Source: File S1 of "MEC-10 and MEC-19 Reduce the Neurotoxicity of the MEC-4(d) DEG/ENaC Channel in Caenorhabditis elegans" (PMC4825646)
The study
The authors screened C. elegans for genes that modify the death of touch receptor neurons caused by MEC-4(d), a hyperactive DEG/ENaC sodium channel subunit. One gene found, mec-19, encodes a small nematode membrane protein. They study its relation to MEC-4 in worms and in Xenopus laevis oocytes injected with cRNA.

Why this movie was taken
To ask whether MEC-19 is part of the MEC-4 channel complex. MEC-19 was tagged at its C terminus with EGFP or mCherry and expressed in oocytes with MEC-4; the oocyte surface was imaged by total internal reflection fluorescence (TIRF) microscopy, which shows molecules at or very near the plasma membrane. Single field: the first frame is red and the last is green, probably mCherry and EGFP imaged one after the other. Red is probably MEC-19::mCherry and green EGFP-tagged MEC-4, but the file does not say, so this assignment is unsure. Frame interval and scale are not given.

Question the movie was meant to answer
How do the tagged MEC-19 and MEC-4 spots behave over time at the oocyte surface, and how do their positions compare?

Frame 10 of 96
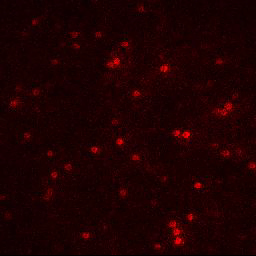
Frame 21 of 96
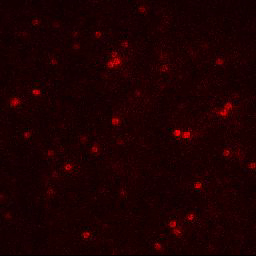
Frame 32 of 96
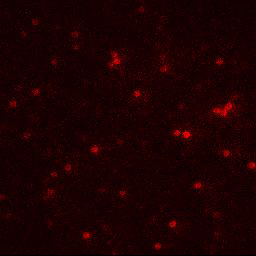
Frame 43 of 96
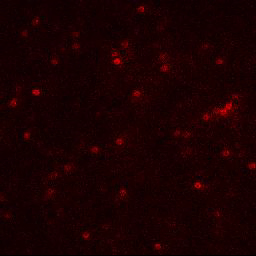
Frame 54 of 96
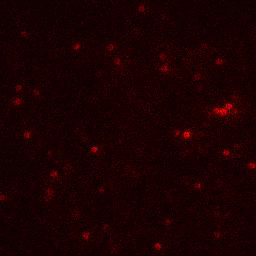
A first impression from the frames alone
The two proteins have different surface mobility, and the mobility pattern suggests the presumed labels are swapped. Seen: most mCherry puncta keep the same positions and neighbours for about 40 frames, even while they flicker. Most EGFP puncta appear, vanish or shift within a few frames, and only a few keep their places. Known from other work (as cited in the notes): MEC-4-containing channels are relatively immobile in oocytes. Inference: the fixed mCherry population behaves like MEC-4 and the mobile EGFP population like MEC-19. Under either assignment, one long-lived shared complex should not show two mobilities. This would fit MEC-19 acting on the channel elsewhere, for example on its surface delivery, or through brief contacts. The main caveat is that frame interval and exposure may differ between the two recordings.

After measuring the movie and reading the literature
Moving MEC-19, fixed MEC-4: already reported
In one patch of frog egg surface, red spots stay fixed and fade in place while most green spots wander; the paper itself says that MEC-19 moves and does not overlap with MEC-4, so green is probably MEC-19 and red probably MEC-4, but the result is not new.

The source paper already reports this result; the check adds numbers to it. What could not be tested comes first: no legend names the colours, no frame interval is given, the colours are sequential, and this is the paper's only movie. Everything below rests on one field.

The observation holds. A red spot is found again within 2 pixels 84% of the time in the next frame and 65% of the time thirty frames later; green gives 63% and 17%, against about 1% by chance. Every quadrant and every tolerance tried agrees. Drift is negligible, and red degraded to green brightness and noise stays at 80% and 61%. Of the longer tracks, 1 of 47 red and 21 of 44 green moved more than 2 pixels. Red spots do not spread even over thirty frames, while green displacement grows about fourfold over eight. Kymographs show the same: straight red columns that blink and end, and wandering green traces.

Three results limit this. Shuffling the frames shows that some of the largest green displacements are linking errors, although the time-ordered rise is not. A quarter of green detections lie at 17 lasting sites, so not all green moves. And green detections on red sites are 1.6 standard deviations above chance, not significant. Long-lived sites overlap at the chance level: 1 of 47 red sites, with about 0.5 expected. This tests shared fixed sites only, not brief contacts or moving complexes.

Which protein is which is inferred. The paper says that MEC-19 molecules moved on the oocyte surface even with MEC-4 and did not colocalize with it, citing this file, and that MEC-19 was tagged with EGFP or mCherry. The moving green is therefore most likely MEC-19::EGFP and the fixed red MEC-4. Against this, the MEC-4 constructs named for this imaging carry EGFP. In Fig 5B MEC-19::mCherry is a dense haze unlike the sparse red here. A longer green interval could also contribute, but would need to exceed thirtyfold to explain the gap alone.

The wider inference is also in print: the Discussion says MEC-19 is not part of the channel complex, may contact it transiently, and may promote removal or inhibit insertion. Co-immunoprecipitation, unchanged trimer counts and fewer MEC-4 spots fit that; partial overlap in neurons (Fig 3A) shows that contact is not excluded. The movie itself tests no mechanism. No other paper found in the searches reports it.

Verdict: a sound observation and a probable correction of the presumed labels, already in the source paper.

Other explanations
1. Longer frame interval for green: cannot be excluded without the interval, but red does not move even over 30 frames (median 0.40 to 0.47 px2, n = 293 pairs at lag 30), so green would need far more than 30 times the red interval (inference). About 0.06 as sole cause.
2. Labels as presumed (red MEC-19::mCherry, green MEC-4::EGFP), so MEC-4 is the mobile one. For: it fits the constructs named in Methods and Fig 5. Against: the text says MEC-19 moves, and MEC-19::mCherry in Fig 5B is a dense haze, not about 40 sparse spots, though a lower dose could change that. About 0.12.
3. Green only seems mobile because it is dimmer or noisier: rejected by the degraded-red control and bright green spots. Crowding causes some false links but not the time-ordered rise. About 0.02.
4. Fixed red spots are debris or autofluorescence: stepwise loss at 26 of 42 sites argues weakly against it; no uninjected-oocyte movie exists. About 0.07; compatible with mobile MEC-19.
5. Drift: rejected, at most 0.25 px.
6. Misregistered colours hide overlap: no shift up to 8 px gives more than 2 matches and none up to 40 px more than 4; a different field cannot be excluded.
Rivals 4 and 6 can hold together with others, so these do not sum to one.

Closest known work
PMC4825646 (source; opened) is the nearest and the only paper opened: same movie, same claim (MEC-19 moves, does not overlap MEC-4, is not in the complex, perhaps brief contact). Left as new: only the mobility numbers, the noise control and the probable colour assignment. Searches returned no other paper that measures MEC-4 or MEC-19 mobility in oocytes, judged from titles and openings. PMC8223032 (not opened): plasmin and MEC-4(d) currents. PMC5207767 (not opened): TIRF of labelled channels in oocytes, other proteins. Chen et al. 2015 and 2016 and Ulbrich and Isacoff 2007/2008, cited by the source, were not found and not read, so MEC-4 immobility from earlier work remains an untested lead.

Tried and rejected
Signal-to-noise explanation: rejected with a degraded-red control. Drift: rejected. Colocalization with shifts up to 40 px: nothing above chance near zero. Linking distances 3, 5, 7 px and match tolerances 1.5-4 px: same conclusion. Frame shuffling: supports time-ordered green motion but shows that some large green displacements are false links. A wholly mobile green population: rejected, 17 lasting sites. The paper was opened in the same batch as the first persistence measures, so later tracking was not blind to its claim.

